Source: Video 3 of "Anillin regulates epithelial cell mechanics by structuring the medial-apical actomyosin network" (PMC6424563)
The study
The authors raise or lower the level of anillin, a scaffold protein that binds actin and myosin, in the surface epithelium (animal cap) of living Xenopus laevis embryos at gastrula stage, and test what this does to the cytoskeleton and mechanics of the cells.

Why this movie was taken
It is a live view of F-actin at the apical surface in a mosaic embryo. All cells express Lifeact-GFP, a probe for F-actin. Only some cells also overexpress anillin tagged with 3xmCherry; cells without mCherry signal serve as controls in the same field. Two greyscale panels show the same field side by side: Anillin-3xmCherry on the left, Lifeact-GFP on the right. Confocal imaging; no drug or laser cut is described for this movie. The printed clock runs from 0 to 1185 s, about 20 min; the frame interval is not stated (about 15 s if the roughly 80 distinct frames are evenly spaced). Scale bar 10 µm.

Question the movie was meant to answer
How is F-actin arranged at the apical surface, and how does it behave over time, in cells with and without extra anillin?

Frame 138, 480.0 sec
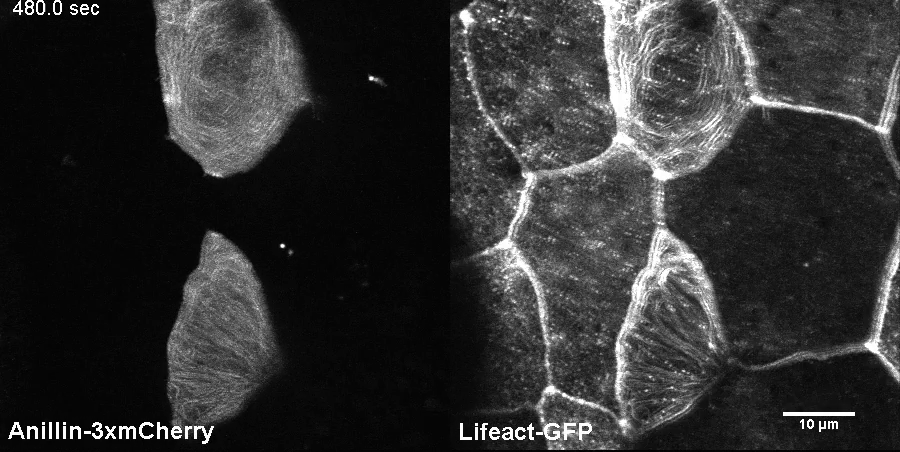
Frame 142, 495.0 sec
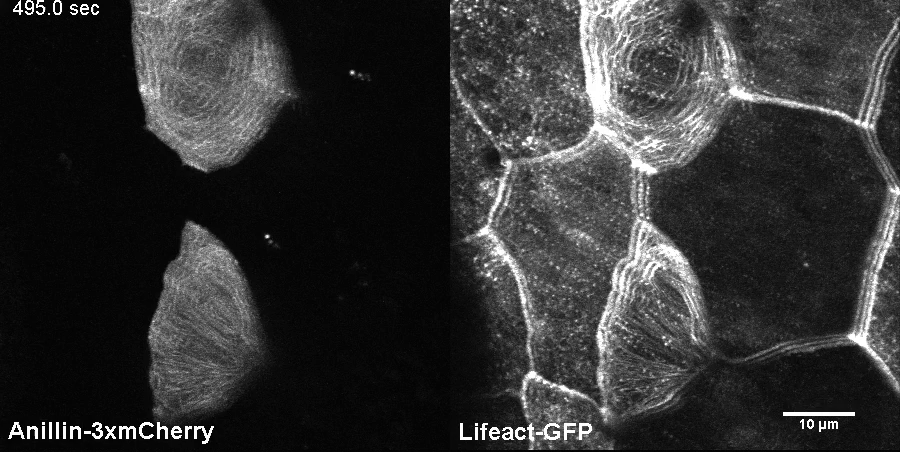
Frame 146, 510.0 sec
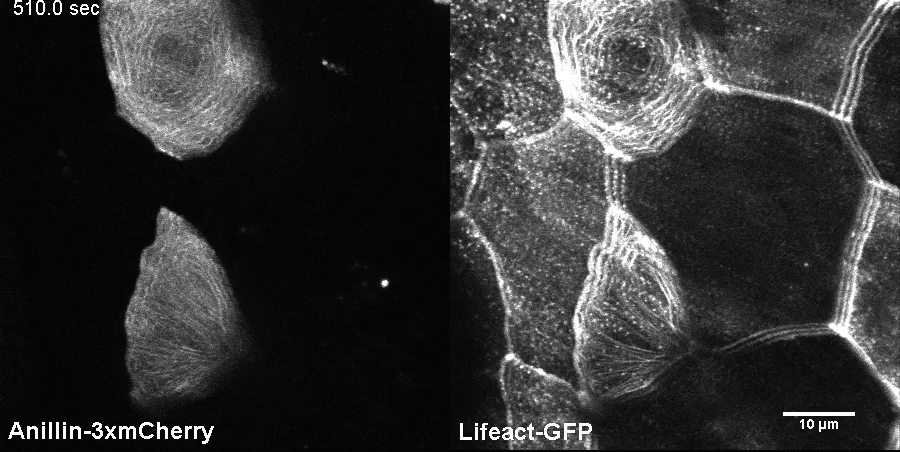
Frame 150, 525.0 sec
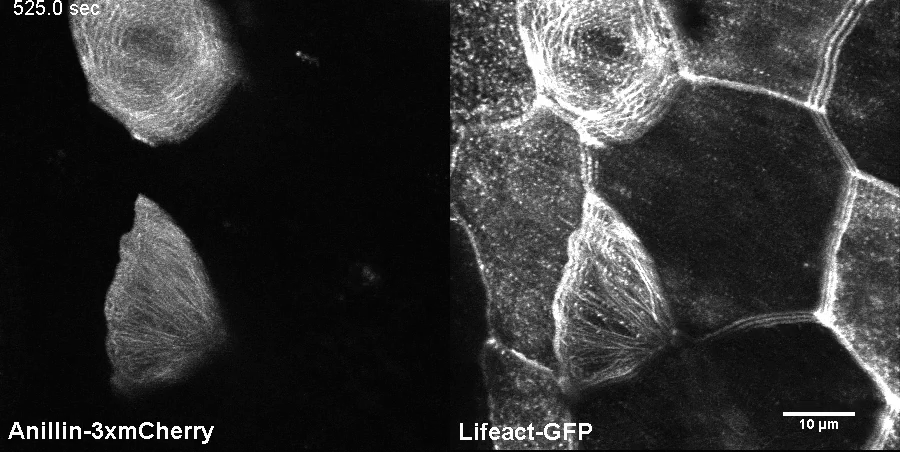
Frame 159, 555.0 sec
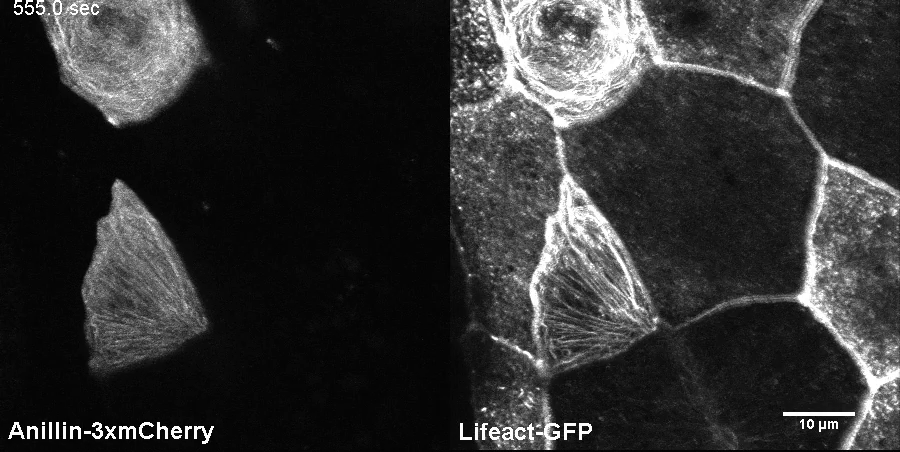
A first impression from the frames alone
The medial array re-aims from transverse fibres to a fan converging on one vertex, before the vertex dims. Seen: fibres that span the short axis until about 330 s form a fan by about 405 s, before the fan vertex dims (about 450 s) and before the fastest drift (about 480-555 s). By 555-570 s long straight fibres come within 1-2 µm of that vertex. The order matters: drift cannot have started the realignment. Inference: the fibres may align to a pull exerted by a neighbour at the vertex, or the cell's own bundles may be pulling it. If the neighbour divides, the fan could be an early readout of that stress. Filament turnover, myosin and force are not measured.

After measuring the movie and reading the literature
Actin cables swing toward a dividing neighbour's furrow
In one frog skin cell loaded with extra anillin, actin cables turn from crosswise to a fan aimed near the spot where the neighbouring cell then pinches in two, and the paper's own legend for this movie already says so.

This rests on one event in one cell, with no measurement of force. It is also already in print: the Video 3 legend says that a dividing cell at lower right forms a contractile ring and, as it pulls on the anillin cell, the fibres orient to the pulling direction.

The change is real. The anillin cell first carries F-actin bundles across its short axis, and these turn into a fan on its lower-right side, in Lifeact and in the anillin channel. A score of convergence beyond that of parallel fibres rises from 0.31 +/- 0.03 at 0-195 s to 0.47 at 240-330 s and 0.56 at 390-450 s. The outline barely changes, overlap 0.92-0.93, and drift stays at or below 1.1 um/min until 450 s, before a surge to 15 um/min at 510 s. The first reader's order holds: fan first, then dimming and fast drift.

Two details need correcting. The turn starts earlier than said: 225 s in Lifeact but 360 s in anillin, and gradual. And the fan does not at first aim at the three-cell vertex. From 240 to 420 s its Lifeact focus lies 3.1-3.8 um away (one outlier), on the edge shared with the lower-right neighbour. That point was already weakly favoured at 105-180 s.

The neighbour divides. A faint F-actin zone is visible at about 420-450 s, measurable from 480-495 s, and becomes a furrow separating two daughters. Fan, furrow and cell tip meet at 555-570 s. The best reading is that cytokinesis pulls on the shared edge and the bundles swing toward it (about 65%, inferred).

Several results speak against certainty. The fan loosens to 0.35 while the furrow band grows brightest. Overexpressing cells form fans with no evident division in Videos 4 and 6, under this cell's own top vertex later, and with similar scores in the upper anillin cell. The bundles carry myosin and may pull the edge themselves. Frames at 480-525 s show tripled junctions, so detail there is unsafe. A Xenopus study found no clear change in cadherin tension during cytokinesis.

What I did not find in the paper is the timing and the focus on the two-cell edge. A convergence that precedes visible furrow F-actin would be worth testing over many divisions, with a cut or a vinculin probe, but here the furrow signal is dim and near the image border.

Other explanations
1. Spontaneous reorganisation of bundles in overexpressing cells, with a chance match to the furrow. For: this cell later builds a focus under its top vertex; the upper anillin cell scores 0.3-0.5 early and 0.5-0.58 late with no dividing neighbour seen; fans in Videos 4 and 6. Against: the focus lies on the edge where the furrow forms. About 20%.
2. The cell's own myosin bundles pull the edge, or bias where the furrow meets it. For: such bundles carry myosin (Fig. 2D); junctions with perpendicular bundles have more vinculin (Fig. 3B); the fan comes before detectable furrow F-actin. Against: direction of force untested. About 12%; may act together with the pull.
3. Focus or depth change, drift or projection. For: tripled junction lines at 480-525 s; no z-stack. Against: at 240-420 s junctions are sharp, drift is at most 1.1 um/min, both channels agree and fibres change gradually. About 3% for that period; scores at 465-540 s are unsafe.

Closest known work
PMC6424563 (opened): the same event, stated in words. Left over: timing and the focus on the two-cell edge.
PMC5361196 (opened): Xenopus epithelium, a cadherin tension sensor shows no significant change in cytokinesis; discusses vinculin at the division site and asymmetric force as an option; the passages read describe no medial bundles in the neighbour. It cites Guillot & Lecuit 2013 and Herszterg 2013 on forces between dividing cells and neighbours (not opened).
Higashi et al. 2016 (not opened; described in PMC6424563): the contractile ring raises tension locally on adherens junctions.
PMC5673306 (abstract only): filaments reorient under myosin-driven contraction inside the dividing cell's own equator.

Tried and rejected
Orientation order toward the rightmost cell corner: ambiguous before 540 s because the corner is not the fan focus. Fan score alone as a sign of pulling: rejected, since other edges and the upper anillin cell reach similar values. Furrow band contrast as an early timing marker: too noisy before about 480 s. Cell masks at the image bottom are cut or touch the label in some frames, so area and lower-tip geometry were not used.

